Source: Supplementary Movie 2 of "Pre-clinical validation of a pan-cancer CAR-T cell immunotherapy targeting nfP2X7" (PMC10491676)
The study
The authors engineer human T cells to carry a receptor (CAR) that binds nfP2X7, a non-functional form of the ATP-gated channel P2X7 reported on cancer cells, and test them on cancer cell lines and on human tumours grown in mice.

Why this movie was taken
It is part of the intravital imaging of injected CAR-T cells at a tumour. Human MDA-MB-231-LM2 breast cancer cells expressing GFP at low level were grown for about 2 weeks in the mammary fat pad of an immunodeficient female NSG mouse. The anaesthetised mouse received nfP2X7-M CAR-T cells labelled with CellTracker Orange, plus 50 kDa Cy5 Dextran to show vessels with active blood flow, into the tail vein. The surgically exposed tumour was filmed by two-photon microscopy (20x objective). Single panel, 60 frames. Scale bar 50 µm. The display colours are not stated, so what the blue and yellow signals are is unsure. No clock is printed; the methods give 5 msec intervals, but the real time between movie frames is unsure.

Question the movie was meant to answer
Where are the labelled CAR-T cells relative to the tumour's blood vessels, and does their position or shape change over time?

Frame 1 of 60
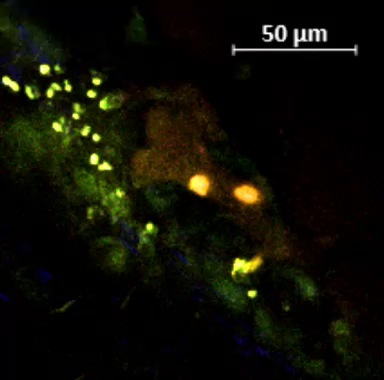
Human CAR-T cells injected into the tail vein reach this mammary tumour only through its blood vessels. To engage nfP2X7 on a cancer cell, they must arrest on the vessel wall, cross the endothelium and crawl through the stroma. In other tissues, arrest depends on selectins, chemokines and integrins, and T cells flatten and polarise before crossing. The movie asks where in that sequence these cells are.

Two CellTracker Orange-labelled cells are the likely CAR-T cells: smooth, intensely filled bodies about 8–10 µm across, the size of activated T cells. Both sit in or against a weak, continuous glow that is broad at one end and narrows to a strip past them, probably a dextran-filled vessel of irregular tumour calibre, though leaked dextran would look similar. One cell is rounded with a slight point, the other oval along the strip; neither has a long protrusion, so neither shows an obvious crawling shape. A single plane cannot separate cells inside the lumen from cells pressed against its outer wall.

The dim neighbouring cells probably include GFP-low tumour cells. The bright 3–4 µm granules among them are too small for whole T cells and are perhaps autofluorescent macrophage contents or debris. Faint streaks may be collagen. Whether blood is flowing cannot be judged yet.

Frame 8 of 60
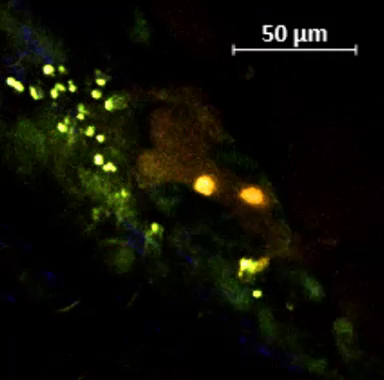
Both CAR-T cells hold their places rather than travelling along the probable vessel. They keep the same spacing, about 20 µm, and the same position beside the glow, while the granules, tumour cells and CAR-T cells all shift together by about 2 µm in the same direction. That shared shift is tissue moving, perhaps from breathing or settling, not T-cell crawling.

Holding still fits firm adhesion, which in other vessels depends on integrins binding the endothelium, but stalled flow or cells already lodged outside the wall would look the same. The time step matters too: crawling at roughly 10 µm per minute would not show if these frames span only milliseconds.

The first cell's slight point has softened and the second remains oval, with no new protrusion, so neither shows polarisation towards crossing. Patches within the glow vary from frame to frame, possibly from passing blood cells that exclude dextran, but a small focus shift could do the same, so flow remains unproven.

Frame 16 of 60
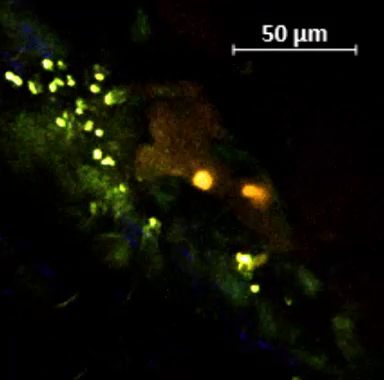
The two CAR-T cells begin to behave differently. The first stays round and holds its place against the probable vessel. The second reshapes along the strip without clearly lengthening: it stays about 11 µm long but narrows from about 7 to 6 µm, and its smooth oval becomes a compact bright end facing the first cell and a dimmer, broader end pointing down the strip. The change builds up gradually and is clearest in the last frames.

Its centre has also moved about 1.5–2 µm down the strip relative to the first cell, while the tissue as a whole drifts by slightly more than that. The granules, clump and dim cells keep their positions relative to the first cell and look almost the same as before, so the plane has barely changed depth and this small displacement is probably the cell's own.

This could be early polarisation or crawling along the vessel. In other T cells, actin pushes out a thin front while the cell body trails, often on the endothelium before crossing. A slight tilt of the tissue near this cell remains an alternative. Crossing is not shown.

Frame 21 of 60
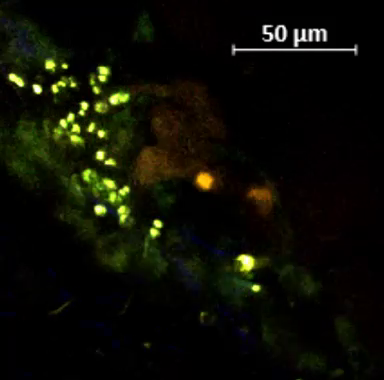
The second CAR-T cell keeps creeping down the probable vessel before the plane of view jumps to a different depth in the tumour. Over the first four steps the surrounding tissue looks nearly unchanged and its landmarks hold their places, yet this cell moves about 1.5 µm further from the first. Its bright end shrinks while its dim, broad end spreads down the strip, as if the body were flowing into a broader front. That would suit a T cell crawling on endothelium, although whether it lies on the inner surface is not shown.

In the last step about ten bright granules appear together in the dim tissue beside the vessel, while others sharpen or vanish and the glow beyond the second cell fades. Cells could not produce so many granules at once across the field, so these were probably already there, just out of focus.

The first CAR-T cell stays round but becomes smaller, as expected if the plane now cuts nearer its edge. The second becomes a dim, broad patch, and how much of that last dimming is its own change cannot be told at this depth. Crossing of the endothelium is not shown.

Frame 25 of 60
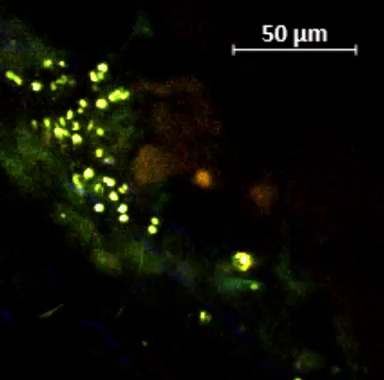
The tumour is moving up and down through the imaging plane, and the second CAR-T cell is poorly sampled while it does. The granules that sharpen at the next frame largely return to their earlier appearance over the two after it, then sharpen again at the end, and the tissue slides sideways by 1–2 µm with them. Breathing probably drives this. If so, the movie frames are unlikely to be only 5 ms apart, because a breath in an anaesthetised mouse lasts about a second.

Both CAR-T cells follow the same rhythm in brightness: they dim, recover and dim again. Their spacing does not follow it. It stays at about 24–25 µm through the swings, so the distance the second cell has gained along the strip is not simply a product of the deepest slices. Any further movement here is about 1 µm or less, and the cell's shape cannot be read from its faint patch.

The dextran-like glow changes too: the strip between the cells nearly vanishes, while a rounded lobe about 16 µm wide persists near the first cell. It may be a vessel bulge or a dye-filled host cell, so the cells' intravascular position remains uncertain.

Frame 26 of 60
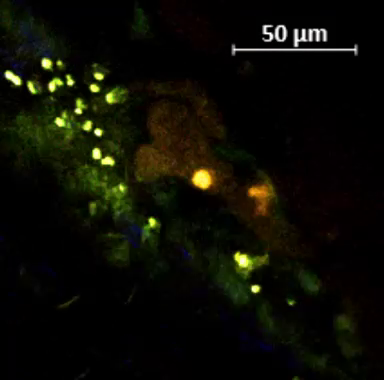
The second CAR-T cell has moved and reshaped for itself, because the tumour has now swung back to the depth seen before the excursion and this cell does not go back with it. In one step the first cell regains its bright, round profile about 8 µm across, many neighbouring granules vanish together, and the dextran-like glow again runs unbroken from the broad region, past both cells and beyond. The granules and dim cells keep their earlier positions within about 1 µm, yet the second cell sits about 24 µm from the first, against roughly 20 µm at the start. Most of that gain is along the strip.

Its smooth oval is also gone. A bright bar now lies across the strip, reaching its edge, with a dimmer arm running along it. This suits a T cell that has crawled a few micrometres along the vessel wall and is now spreading or probing there, as T cells elsewhere do before crossing. A small local tilt of the tissue could add to the change, and crossing is not shown.

A continuous channel fits a vessel better than a dye-filled host cell, although the rounded lobe keeps a distinct edge and stays ambiguous.

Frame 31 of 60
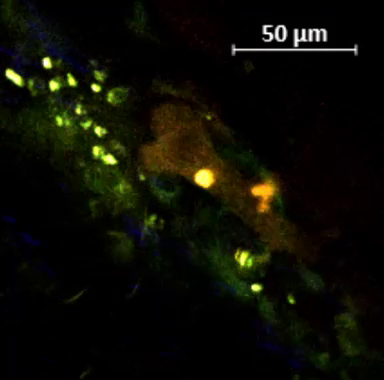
The second CAR-T cell now has a branched shape that holds steady, so the case for a real shape change is stronger. The tumour makes one more brief excursion in depth, when extra granules appear and this cell nearly fades out. The plane then stays fairly constant for four frames. Through these, the cell keeps a bright two-lobed bar against the strip's outer edge and a short, beaded arm along it, about 25 µm from the first cell. Its dye has also brightened, so poor sampling alone explains the shape less well. It may be spreading on the vessel wall, but a lobed, partly fragmenting cell or two overlapping cells would look similar.

The first cell stays round at the opposite edge, in the same tissue, so the difference is not simply shared motion. The rounded lobe now merges with the broad glow, making a vessel bulge likelier than the dye-filled host cell I suggested. Neither cell advances along the channel or clearly leaves it.

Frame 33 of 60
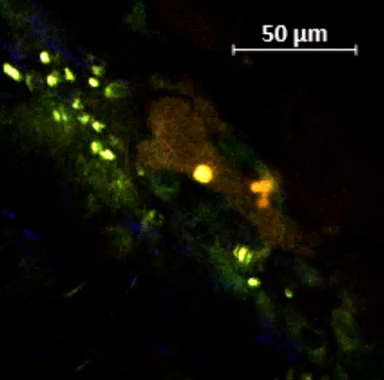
Neither CAR-T cell migrates or visibly changes its behaviour over this short interval. The tumour slides by about 2 µm, and both cells ride with the probable vessel and its neighbouring granules, staying about 24–25 µm apart. They are therefore held in the tissue or confined with it. Firm adhesion to the endothelium would do this, but so would lodging outside the wall or sitting in stalled blood.

The second cell keeps its two-lobed bar and short arm through another shift, so its branched form is not a passing effect of motion. A crawling T cell usually remodels its front within tens of seconds, so an unchanged outline means either a stationary cell or too little elapsed time. Stable spreading, a damaged cell and two overlapping cells all remain possible. The first cell stays round, with no sign of polarisation. The glow changes only slightly at its broad end, which does not establish blood flow.

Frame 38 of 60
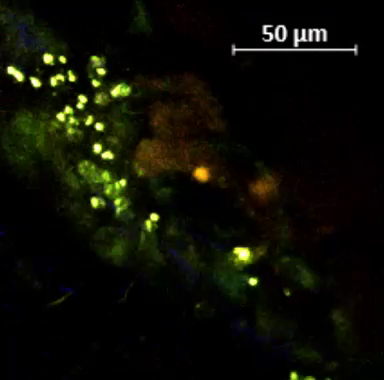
The second CAR-T cell draws in its arm and begins to shift outward before the tumour makes another sudden excursion in depth. Over four fairly steady frames its beaded arm shortens step by step to a stub beneath the bar, leaving a compact wedge about 10 by 6 µm, and its centre moves about 1.5 µm towards the strip's outer side. The first cell stays round in the same tissue, and the granules look almost unchanged. Real withdrawal of a protrusion is therefore more likely than a depth drift. In culture, some T cells crossing endothelium pull exploratory pseudopods back from beneath it (PMC5810271), but where this arm lay relative to the endothelium is unknown.

In the last step many granules appear together, both cells dim and the strip past them nearly disappears, as in earlier excursions, probably from breathing. The second cell becomes a diffuse patch, so its lobes cannot be followed at this depth. The cells are now about 26 µm apart, roughly 1 µm more than in the previous brief excursion to a similar depth, which again suggests slow movement of the second cell. Crossing is not shown. The broad glow persists, suggesting that the probable vessel is deeper there than along the strip.

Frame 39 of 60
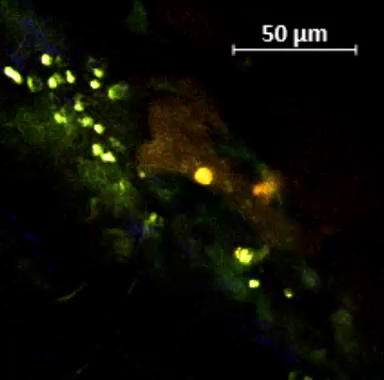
The tumour swings back from its depth excursion within one step, and both CAR-T cells return with it, about 25–26 µm apart, so neither visibly migrates in this step. The first cell is again a bright, sharply round body, now about 7 µm across, many granules fade together, and the dextran-like strip again runs past both cells. So brief and reversible a change fits a breath better than any cell behaviour.

The second cell changes from a diffuse patch to a compact, uneven body, with a bright blunt end facing the first cell and a dimmer part at the strip's outer edge. The beaded arm does not return although the tissue again resembles that of the frames just before the excursion, when the arm was already reduced to a stub. This favours retraction, though the depth may not be exactly restored.

A faint band of tissue, perhaps tumour or perivascular cells, borders the strip here and meets the cell's dim side. This places the cell near the probable vessel wall, but overlap in one plane could mimic contact, and crossing is not shown.

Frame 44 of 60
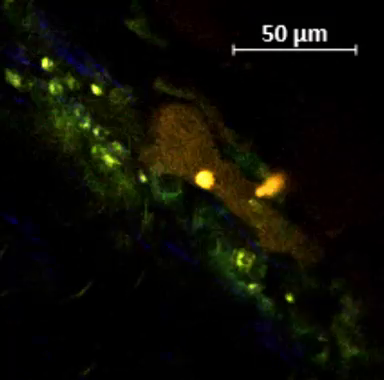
The second CAR-T cell moves outward across the edge of the probable vessel, and by the end nearly all of it lies outside the dextran strip. Its centre shifts about 4 µm away from the strip over these five steps. The shift keeps growing while the tumour swings back and forth in depth, so the swings do not produce it. When granules and dim cells look almost as they did while the cell was branched, the arm is gone and the body is a narrow, two-lobed bar set obliquely across the edge. That turn and loss of branches are therefore probably real.

As the tissue settles, the dextran strip becomes continuous and sharp-edged, as expected for a channel rather than diffuse leakage. The cell is now a single bright body, about 13 by 6–7 µm: its narrow end touches the dextran and its broad end points into the tissue beside a dim, possibly perivascular cell. Granules dim and fibre-like streaks, perhaps collagen, strengthen in this last step, so its sudden brightening is partly a change of depth.

A T cell passing through the wall would look like this, with its bulk emerging first. The endothelium is unlabelled, however, and an unfilled side branch or an already subendothelial cell remains possible. The first cell stays round at the opposite edge, roughly 27 µm away.

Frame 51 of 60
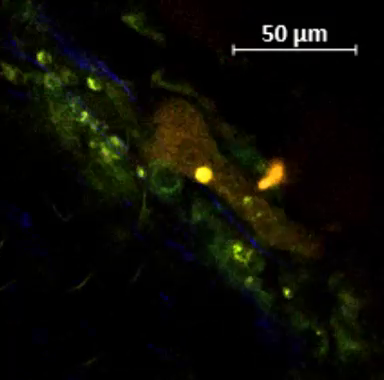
The second CAR-T cell keeps moving outward from the probable vessel into the tissue. Across fairly steady frames its centre shifts another 2–3 µm away from the dextran strip relative to the first cell, while granules and dim cells nearby move 1 µm or less. Its broad end swings and swells away from the strip until the cell is club-shaped and stands almost across the vessel's axis, with its narrow end barely reaching the dextran. In other tissues, a T cell leaving a vessel often has its bulk outside and a thin tail trailing at the wall, which this resembles. The wall itself is not labelled, so the exit is inferred.

The cell covers almost 0.4 µm per frame. T cells in a mouse melanoma crawled at mean speeds of about 1–5 µm per minute (PMC7387409). If this cell is similar, frames are several seconds or more apart, not milliseconds.

Slow depth drift adds to the change: small granules appear within the strip, a fibre along its opposite edge sharpens, and the first CAR-T cell's outline shrinks slightly to about 7 µm. That cell remains round at its edge, now roughly 28 µm away, with no polarisation, so movement is confined to the second cell.

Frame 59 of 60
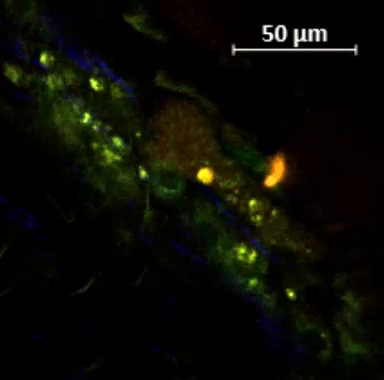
The second CAR-T cell draws fully clear of the dextran strip, though more slowly than before, as the imaging plane also drifts. Its centre moves about 2 µm further outward relative to the first cell, and its narrow end is now separated from the fading dextran. Over the same steps it turns more upright and bends into a bean about 13 µm long. Continued crawling in the tissue would do this, but this depth has no earlier match to compare with, so the bend itself could be a tilted, curved cell cut at successive levels. It abuts a dim neighbour, possibly a tumour or perivascular cell, but engagement is unproven.

The plane is probably drifting towards the wall of the probable vessel. The dextran strip dims step by step while granules inside its outline multiply and sharpen, as expected if a granule-rich cell above or below the lumen, perhaps a macrophage, comes into view. The larger granules hold their places, so they are not being carried by flow; material stuck inside a stalled vessel is also possible.

The first cell stays round at the opposite edge, about 29 µm away, with no sign of crossing. Its outline has shrunk to about 6 µm, which fits the same drift.

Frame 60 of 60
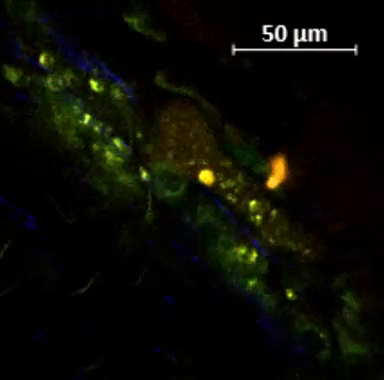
Neither CAR-T cell visibly migrates or changes shape in this last step. Both ride a shared tissue shift of about 1 µm and stay about 29 µm apart, the first round and the second a bean against its dim neighbour, so contact with that neighbour persists but engagement of nfP2X7 is not shown.

More fine granules sharpen beside the first cell, within the strip and now along the edge of the broad glow, which narrows slightly. This continues the probable drift towards the wall or a neighbouring granule-rich cell. It also leaves open whether part of the broad glow is a dye-filled host cell, such as a macrophage.

Over the whole movie the first cell stays put and round. The second moves about 5 µm along the probable vessel, pauses with a branched shape, then shifts about 10 µm outward, from straddling the dextran edge to lying beyond it. The same tissue depth was revisited during the earlier part of this journey and the cell had not gone back, so much of the movement is its own. This is what transmigration would look like, but without a labelled wall or a view in depth the crossing is inferred, and blood flow remains unproven.

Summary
Infused CAR-T cells must leave blood vessels before they can bind nfP2X7 on tumour cells. In other tissues they arrest through adhesion molecules, polarise and crawl across the endothelium. Here, two CellTracker Orange-labelled cells, probably CAR-T cells, lie beside a weak glow that is probably a dextran-filled vessel. No clock is shown, so times are frame numbers.

At frame 1 both cells are compact and about 20 µm apart. The first stays round at its edge and shows no polarisation; its outline shrinks from about 8 to 6 µm as the plane drifts. The second behaves in stages. Between about frames 8 and 26 it moves some 5 µm along the strip and turns from an oval into a branched shape. It pauses to about frame 34. It then draws in its arm, becomes a single oblique body and shifts about 10 µm outward by frame 60, ending as a bean beside a dim cell, about 29 µm from the first.

Breathing probably causes the brief depth changes at frames 21–25, 27 and 38, and slow drift contributes late. They do not explain the main movement: when the tissue returns to an earlier depth, as at frames 26 and 41–43, its landmarks return within about 1 µm but the second cell does not.

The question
The movie answers largely. Both labelled cells lie in or against the probable vessel at frame 1. The first remains there. The second straddles the dextran edge up to about frame 31, lies almost wholly beyond it by frame 44, and ends clear of it by several micrometres, with its shape changing from oval to branched, oblique and bean-like (frames 1, 31, 44 and 60). The movie's published caption describes transmigration through blood vessels, and this sequence fits that.

The crossing itself is still inferred. The endothelium is unlabelled, and one plane cannot show whether the cell began inside the lumen or already beneath the wall. The bean shape after frame 51 has no depth-matched comparison. Blood flow is not established. True speed is unknown, but at usual T-cell speeds, about 0.4 µm per frame implies several seconds or more between frames rather than milliseconds.

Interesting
1. The two neighbouring cells differ: only the second crawls, reshapes and shifts outward. It may have met a permissive stretch of wall or be more activated, while the first is merely lodged or not viable. The difference is clear, but its cause is a guess with two cells. Timed z-stacks with a labelled endothelium, a viability dye and non-targeting T cells would test whether the CAR matters for exit.

2. Granule-rich material sharpens within the strip's outline by frame 60, with similar granules in the surrounding tissue. It could belong to perivascular macrophages, which in mouse skin take up circulating dextran (PMC4961461), so uptake might also explain part of the glow. Its presence is clear, but its identity is uncertain. Macrophage labelling, spectral imaging and a no-dextran control would separate dye uptake from autofluorescence.

3. The second cell lies against the same dim neighbour from frame 44 to 60, while fibre-like streaks run beside the strip. The neighbour could be a tumour target or a perivascular cell, and the fibres might guide or confine T cells. Apparent contact is moderately certain, but function is a guess. A bright tumour marker, T-cell calcium reporter and second-harmonic imaging of collagen would help.

